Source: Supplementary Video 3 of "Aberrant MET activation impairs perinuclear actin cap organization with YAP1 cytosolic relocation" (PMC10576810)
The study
The authors ask how the receptor tyrosine kinase MET affects the actin cytoskeleton, nuclear shape, cell movement and the regulator YAP1. They mainly compare human colorectal cancer LoVo cells, which naturally carry an uncleaved, constitutively active MET (called MET+), with LoVo cells in which MET is knocked out by CRISPR/Cas9.

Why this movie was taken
It follows living MET+ cells by optical diffraction tomography (ODT), to complement fluorescence imaging of actin. The image is built from differences in refractive index, so contrast is label-free: in this grey display, brighter should mean higher refractive index, and no colour marks a particular protein. Single panel, 60x water immersion objective; the methods say planes through the cell centre were selected, aligned and cropped. Images were taken every 10 min for 12 h; about 72 distinct images are each repeated in the file. No clock, label or scale bar is visible in the first and last frames.

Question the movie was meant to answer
Does the internal organisation of living MET+ cells change over 12 h, and if so how, when and where in the cell?

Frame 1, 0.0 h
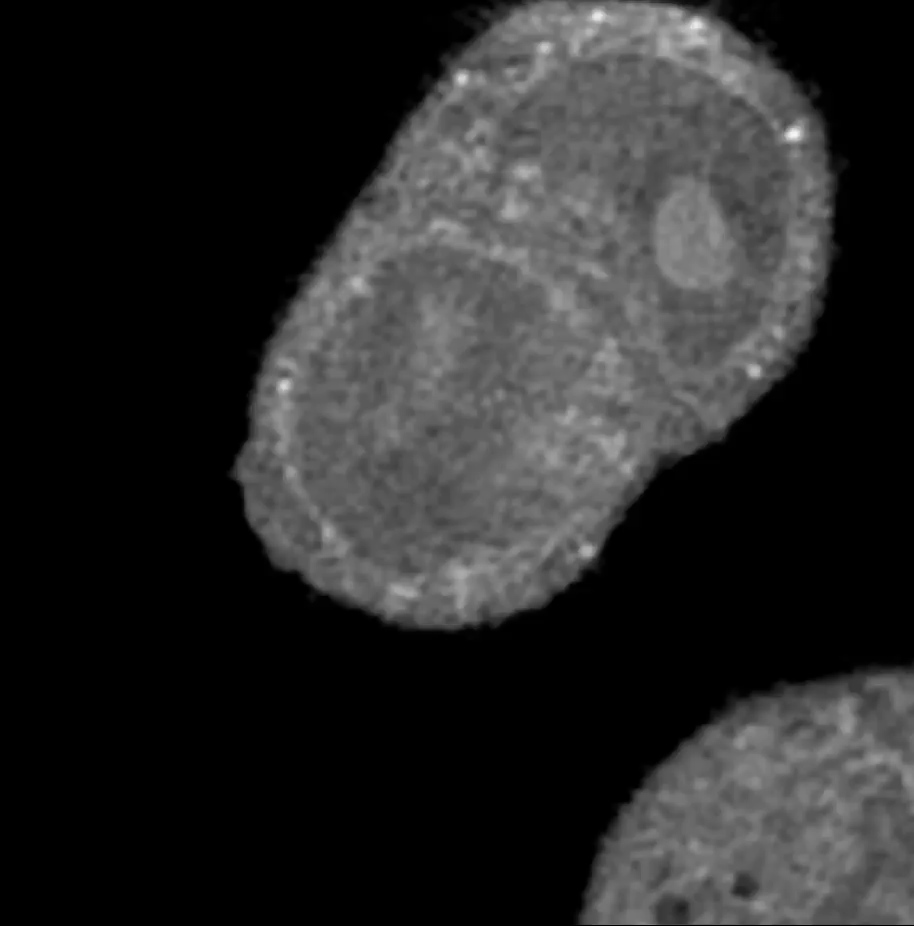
These LoVo colorectal cancer cells carry a MET receptor that stays active without cleavage. In other work, MET signals through pathways such as PI3K and Rho-family GTPases to remodel actin, and actin in turn pulls and presses on the nucleus and influences YAP1. The movie asks whether that activity goes along with internal reorganisation over 12 h. Contrast here follows refractive index, roughly the local concentration of dry mass, so neither MET nor actin can be identified directly.

At the start, two rounded, compact cells are pressed together as a doublet. A notch on one flank marks their probable junction, although no continuous boundary is resolved, so a single binucleate cell is not strictly excluded. Each nucleus fills most of its cell, leaving a thin cytoplasmic shell on the outer side. The nucleoplasm is less dense than the cytoplasm, while the upper nucleus holds one compact, dense nucleolus, rich in RNA and protein. The lower nucleus shows only diffuse denser patches, perhaps because its nucleoli lie outside this plane. Small, very dense granules in the cytoplasm are probably lipid droplets or other dense organelles. A low bulge on the lower cell's outer side may be a bleb or small protrusion. A neighbouring cell, separate from the doublet, contains low-density vacuoles.

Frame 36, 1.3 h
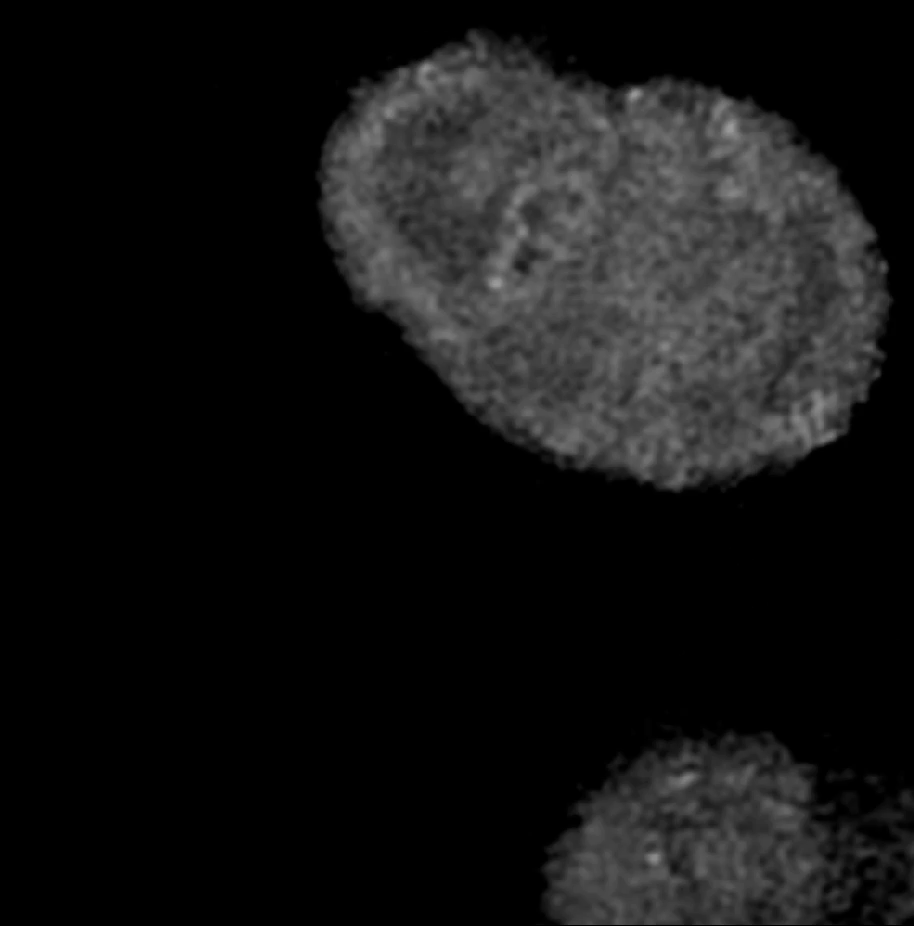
The two cells turn together as a unit without coming apart. Their shared axis swings by roughly a quarter turn, with the largest step, about 60 degrees, in the last 10-20 min, if the cell at each pole is the same one throughout. Adhesion at the junction probably holds them together, while actomyosin traction could drive the turn. Loose attachment and passive rolling would look similar, so this is not evidence of MET-driven migration.

The lower nucleus reveals a distinct nucleolus by 0.2 h, supporting the earlier guess that it lay outside the plane. By 1.1 h both nuclei sit at opposite poles as dome-shaped profiles, with dense, organelle-rich cytoplasm between them. That cytoplasm may press on the nuclei, but rotation also exposes new cross-sections. A low-density vacuole shows on the inner side of the lower nucleus from 0.3 to 0.9 h, and by 1.2-1.3 h low-density spots lie beside the smaller cell's nucleus.

The present section is dim and blurred, so missing nucleoli and granules do not show that these structures dissolved.

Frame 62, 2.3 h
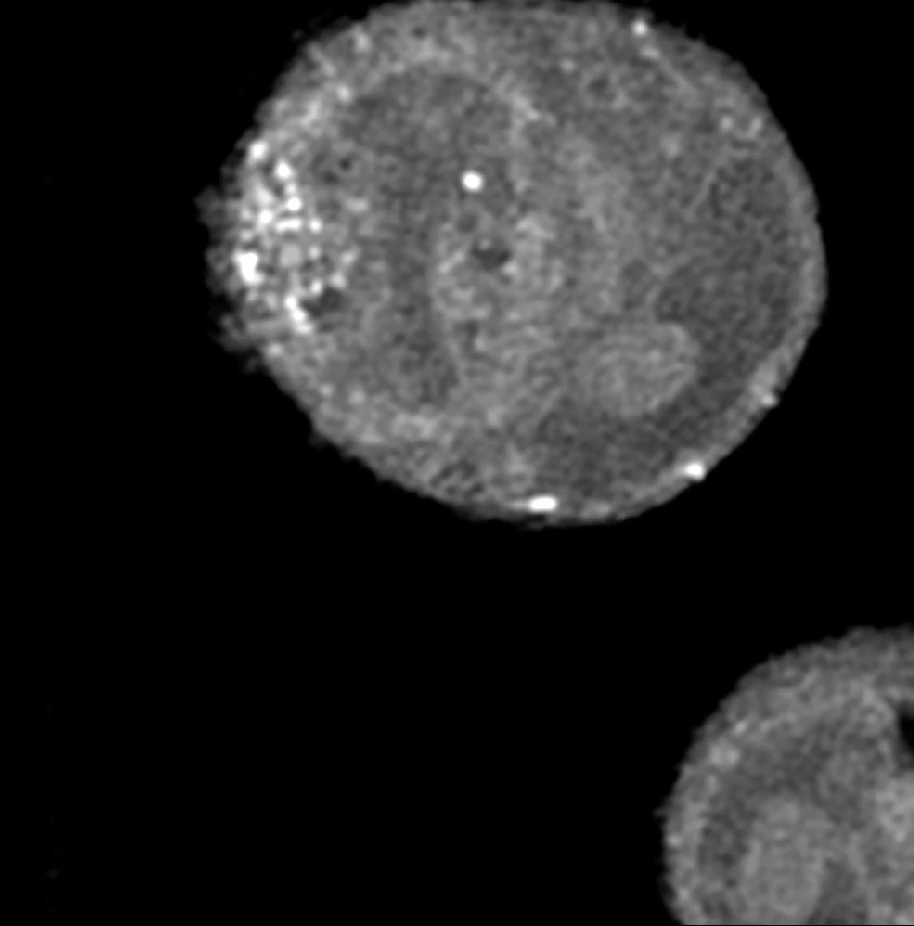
The smaller cell gathers very dense granules in the cytoplasm between its nucleus and outer membrane, giving that pole a distinct internal organisation. A few granules line the edge at 1.5-1.7 h. A cluster appears at 1.8 h, spreads into a cap by 2.0 h and persists to 2.3 h, while the doublet rocks back and forth. The cap stays with the same outer pole, beneath a ragged surface of small protrusions. These are probably lipid droplets or lysosome-related organelles, carried or held there by the cytoskeleton, but tilting could also bring an existing cluster into the plane.

The notch shallows and the doublet rounds up, perhaps as the cells tighten their contact. The smaller cell's nucleus becomes crescent-like, curving around vacuole-bearing, granular cytoplasm on its inner side, which fits mechanical indentation but does not prove it. The larger cell shows a prominent nucleolus at 1.7 h and again at 2.3 h, supporting the view that its nucleolus had only left the section.

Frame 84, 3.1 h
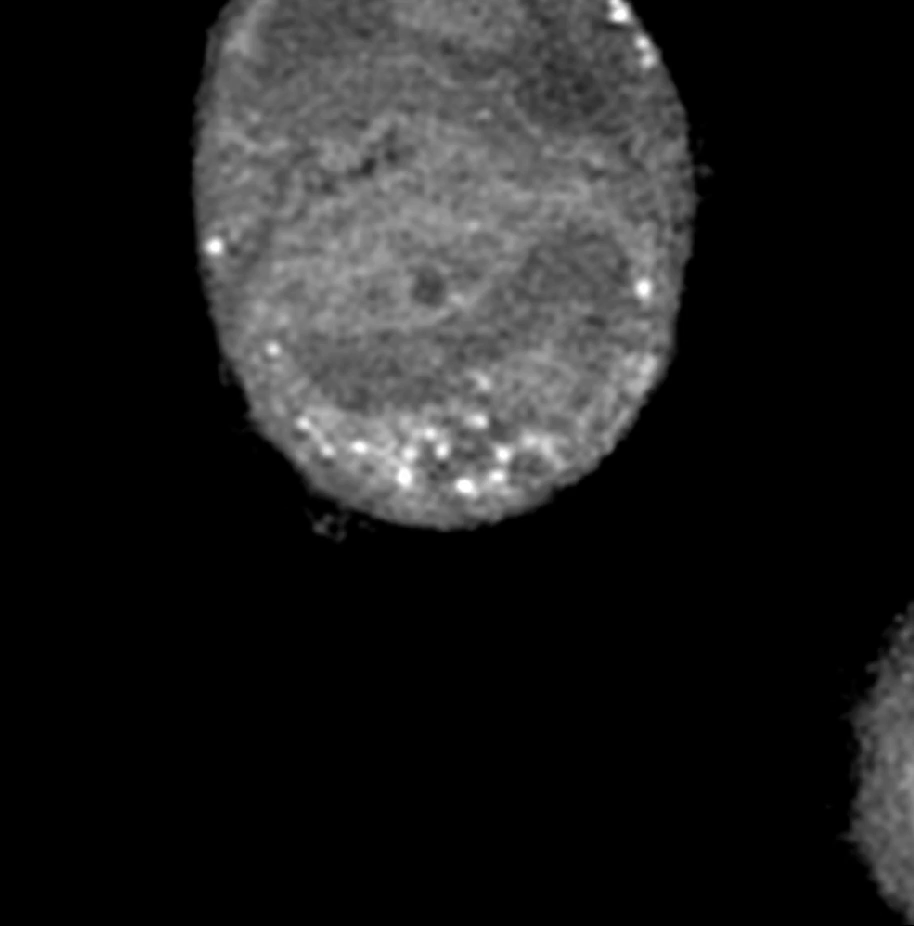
The doublet now spins in one direction instead of rocking: the smaller cell's pole sweeps through about 240 degrees, some 80 degrees per 10 min until 2.6 h, pausing until 2.9 h, then turning again by 3.0 h. The neighbouring cell does not revolve with it, so the doublet itself is turning. Persistent traction by the actomyosin cortex could power this, though passive rolling remains possible.

The internal layout turns as a unit. The smaller cell keeps its crescent nucleus cupped around a dense pocket with a low-density vacuole, which suggests a lasting nuclear indentation rather than a chance section. That pocket may hold the centrosome and Golgi. Two nucleoli show in this nucleus at 2.6 and 2.9 h. A faint row of low-density spots appears between this pocket and the partner's nucleus at 3.0-3.1 h; these could be small vacuoles or gaps between the cells.

The granule cap leaves the section at 2.6-2.9 h and is back at the same outer pole by 3.1 h, so its earlier appearance may also owe much to tilting. That pole briefly draws out into a ragged point at 2.6 h, perhaps a short-lived actin-based protrusion, then rounds again by 2.9 h.

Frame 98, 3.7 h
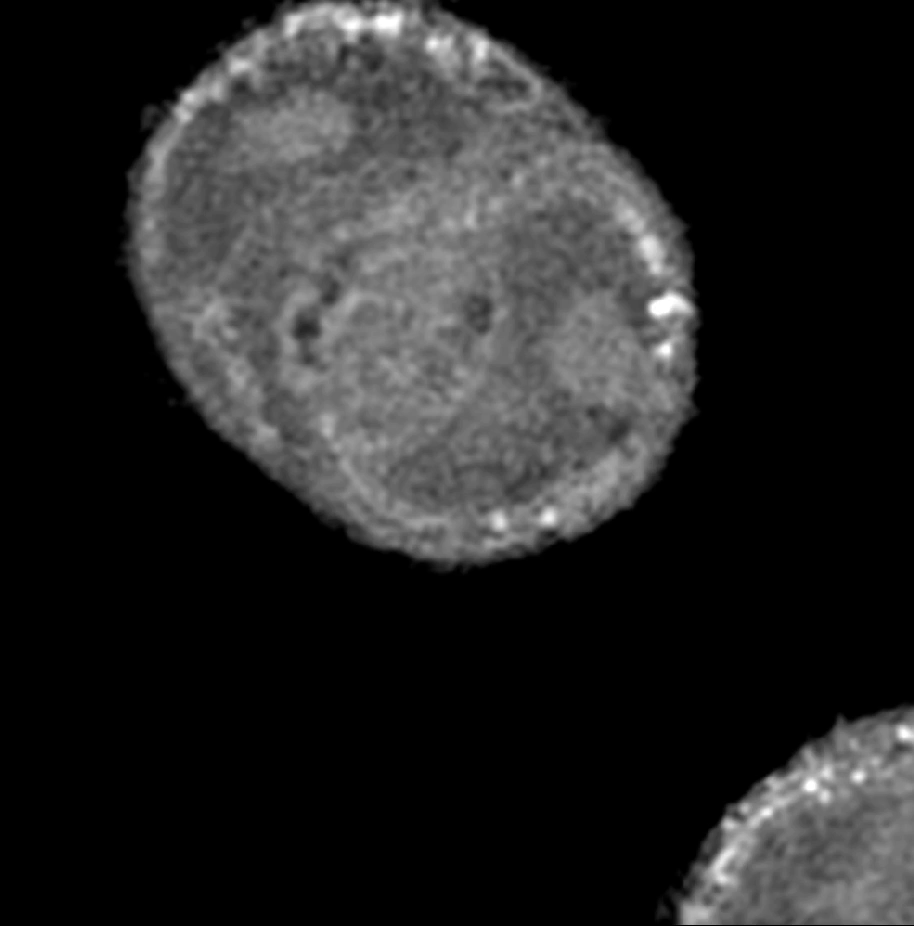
The doublet swings back against its earlier spin, then settles. Its axis reverses by roughly 35-45 degrees by 3.3 h and changes little afterward, so rotation keeps neither a steady rate nor a fixed direction. A change in where the cortex pulls could do this, as could intermittent passive rolling.

The granule-capped cell carries its layout with it: the nucleus still cups the dense inner pocket with its single low-density vacuole, strengthening the case for a lasting indentation. The cap thins from a thick cluster to a few granules along the edge by 3.7 h, while the nucleus fills more of that pole and shows a large nucleolus. Granules may be spreading beneath the cortex, but tilting could do the same. This cell's section now matches its partner's, so "smaller" may have reflected the plane.

A row of low-density spots between the nuclei persists, its largest spots clearer by 3.7 h. These are probably vacuoles or small gaps at the junction. The partner now also shows granules rimming its outer pole, as does the separate neighbour, so peripheral granules are not unique to one cell.

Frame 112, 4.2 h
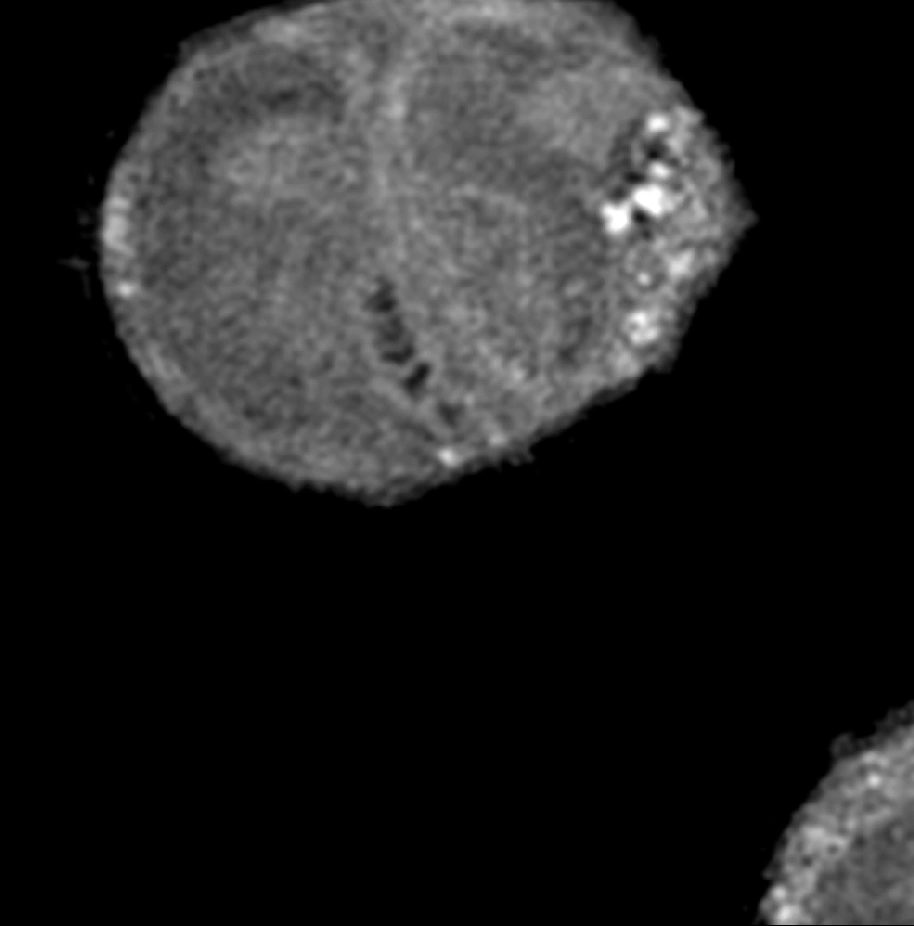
The doublet stays nearly still until 4.0 h, then swings by about 65 degrees within 10 min, another bout of rotation. Its two cells remain joined and are now better separated: a dense seam runs inward from one flank, and the row of low-density spots lines up with the seam's far half, reaching toward the opposite surface. This favours two cells over one binucleate cell and makes the spots probably fluid-filled gaps at the junction, though vacuoles along it remain possible. At 4.0 h the row reads as one curved slit, then as separate spots again at 4.2 h, so the gaps may connect out of the plane or be blurred together there.

The granule cap fills its pole at 3.9 h, while the nucleolus there is lost from view, and by 4.0 h the section again resembles that at 3.7 h. Such a reversal implies a shift in section depth, so the earlier idea that granules spread beneath the cortex now looks unlikely. At 4.2 h the cap is back beside the nucleus, and that pole draws into a point as at 2.6 h, perhaps through local actin-driven protrusion.

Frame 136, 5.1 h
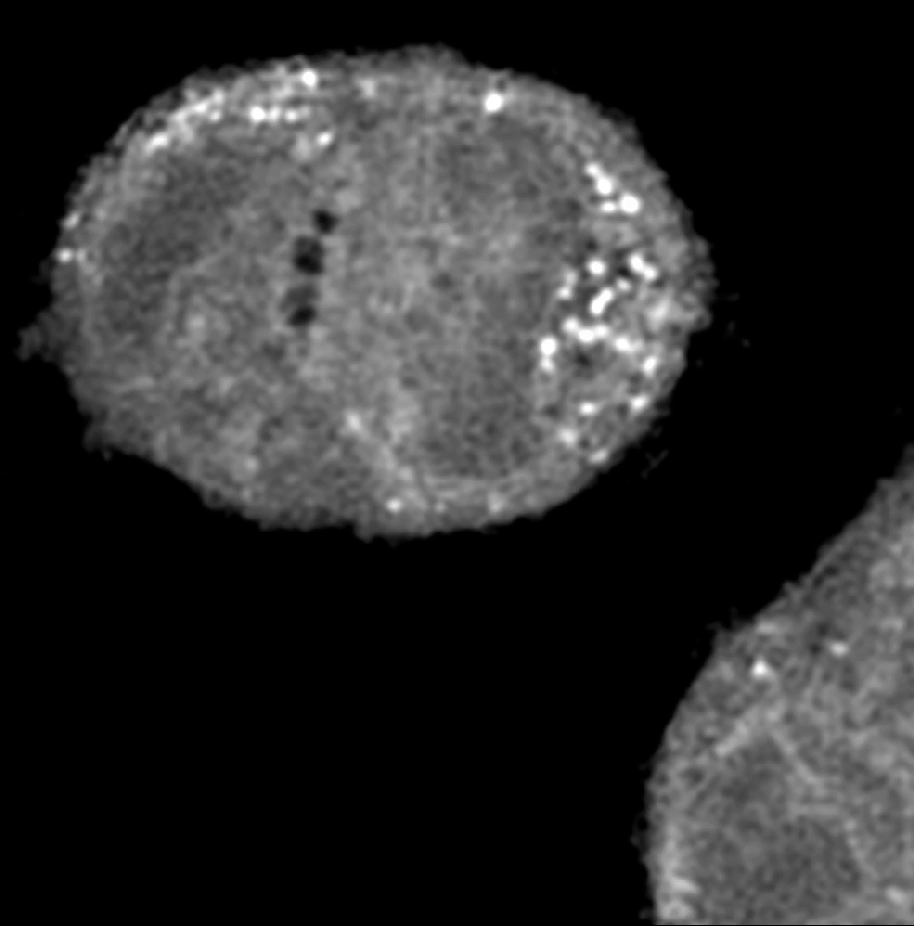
Both cells now hold dense granules on the side facing away from their shared contact, so the doublet takes on a roughly mirrored organisation. The partner's granules form a cap by 4.7 h and line its outer edge to 5.1 h, while the first cell's cap broadens at 4.7-4.8 h and then looks looser, with separate granules and low-density spaces. Cytoskeletal transport could collect granules away from the junction, but a change in section depth could also expose them and alter their apparent spacing.

The first cell's nucleus has a concave outer face against this pocket at 5.0-5.1 h. Crowded organelles may indent it, although a lobed nucleus could look alike.

The doublet rocks rather than spins: it turns back by about 40 degrees by 4.4 h, then swings forward again by about 30 degrees at 5.1 h. The row of low-density spots follows the curved seam through 4.8-5.0 h, favouring small junctional gaps over vacuoles; they may be early lumen-like spaces. The partner extends a short, ragged protrusion at its outer pole by 5.1 h.

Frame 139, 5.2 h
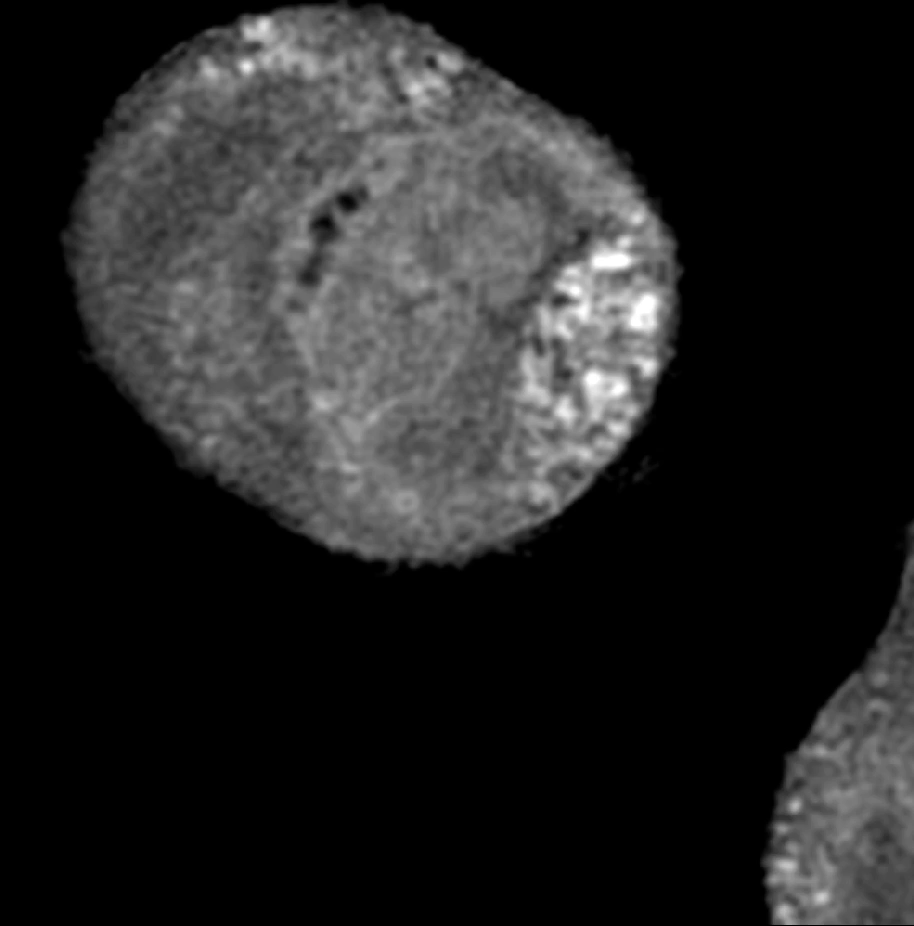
The doublet rounds up and turns back by some 15-30 degrees within 10 min: its profile goes from about 1.4 to 1.2 times as long as wide, and the partner's ragged outer protrusion disappears. Cortical actomyosin tension and tighter cell contact could cause this, but a tilt toward end-on view would also make the profile rounder.

The junction now arcs from flank to flank, with the first cell bulging into its partner. The low-density spots still sit along it, in a closer-packed chain, which supports junctional gaps over vacuoles within either cell.

The first cell's granules form a compact cap against the concave side of its nucleus, so the crowded pocket and nuclear indentation persist together. The image is softer here, so the granules' merged look is not evidence of fusion. The partner's rim of granules is less continuous.

The separate neighbour's edge lies farther from the doublet and shows granules along it, through retraction, movement or a different section.

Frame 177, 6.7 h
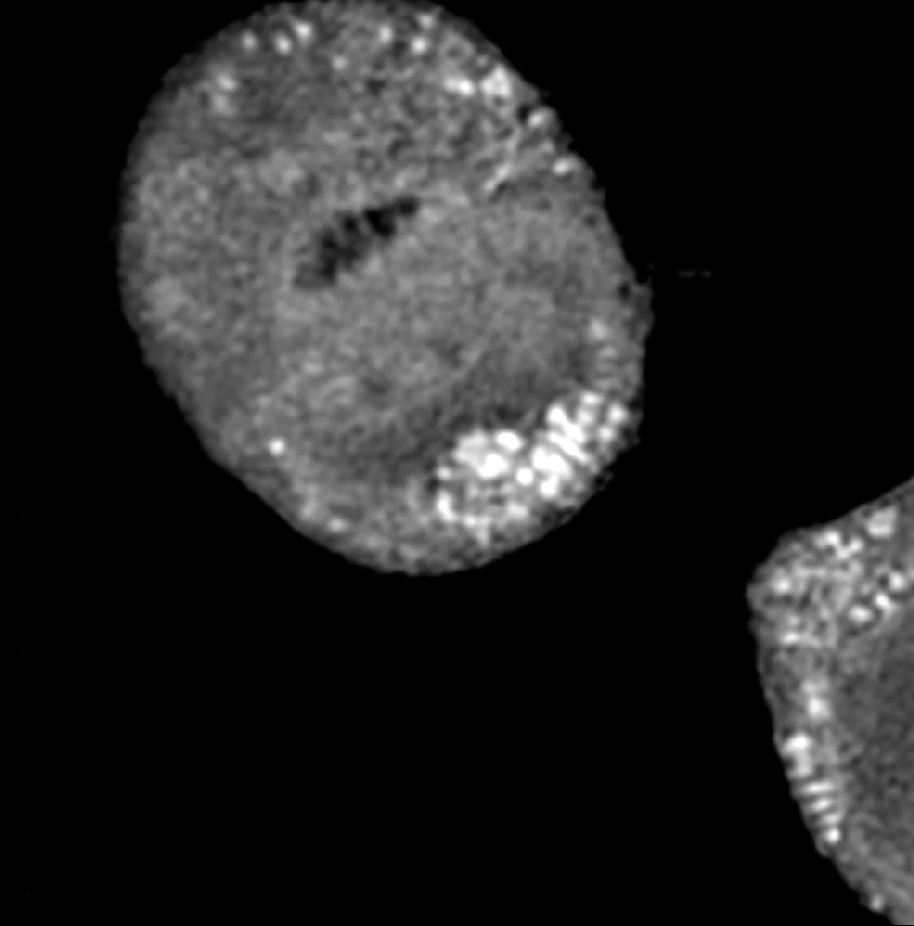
The two cells now share one elongated, low-density space at their contact, where there had been a chain of separate spots. The spots broaden and join by 5.5-5.9 h, and the space persists to 6.7 h through about an eighth of a turn and partial return. Its width fluctuates, partly with section depth, so steady growth is not shown. The cavity stays midway along the seam and reaches neither flank in this plane. That strengthens the early-lumen reading: in other epithelia, neighbouring cells direct secretion and fluid to a shared apical surface. Its beaded interior could be microvilli or unmerged gaps, and clustered vacuoles remain possible.

The first cell keeps its granule cap opposite this cavity, with the nucleus between them and concave toward the cap, so its polarised layout outlasts the rotation. The cap loses its separate granules at 6.4 h but regains them by 6.7 h, probably a focus or depth effect.

The neighbour nearly leaves view by 5.9 h, then returns, pushing a blunt, granule-rich corner toward the doublet.

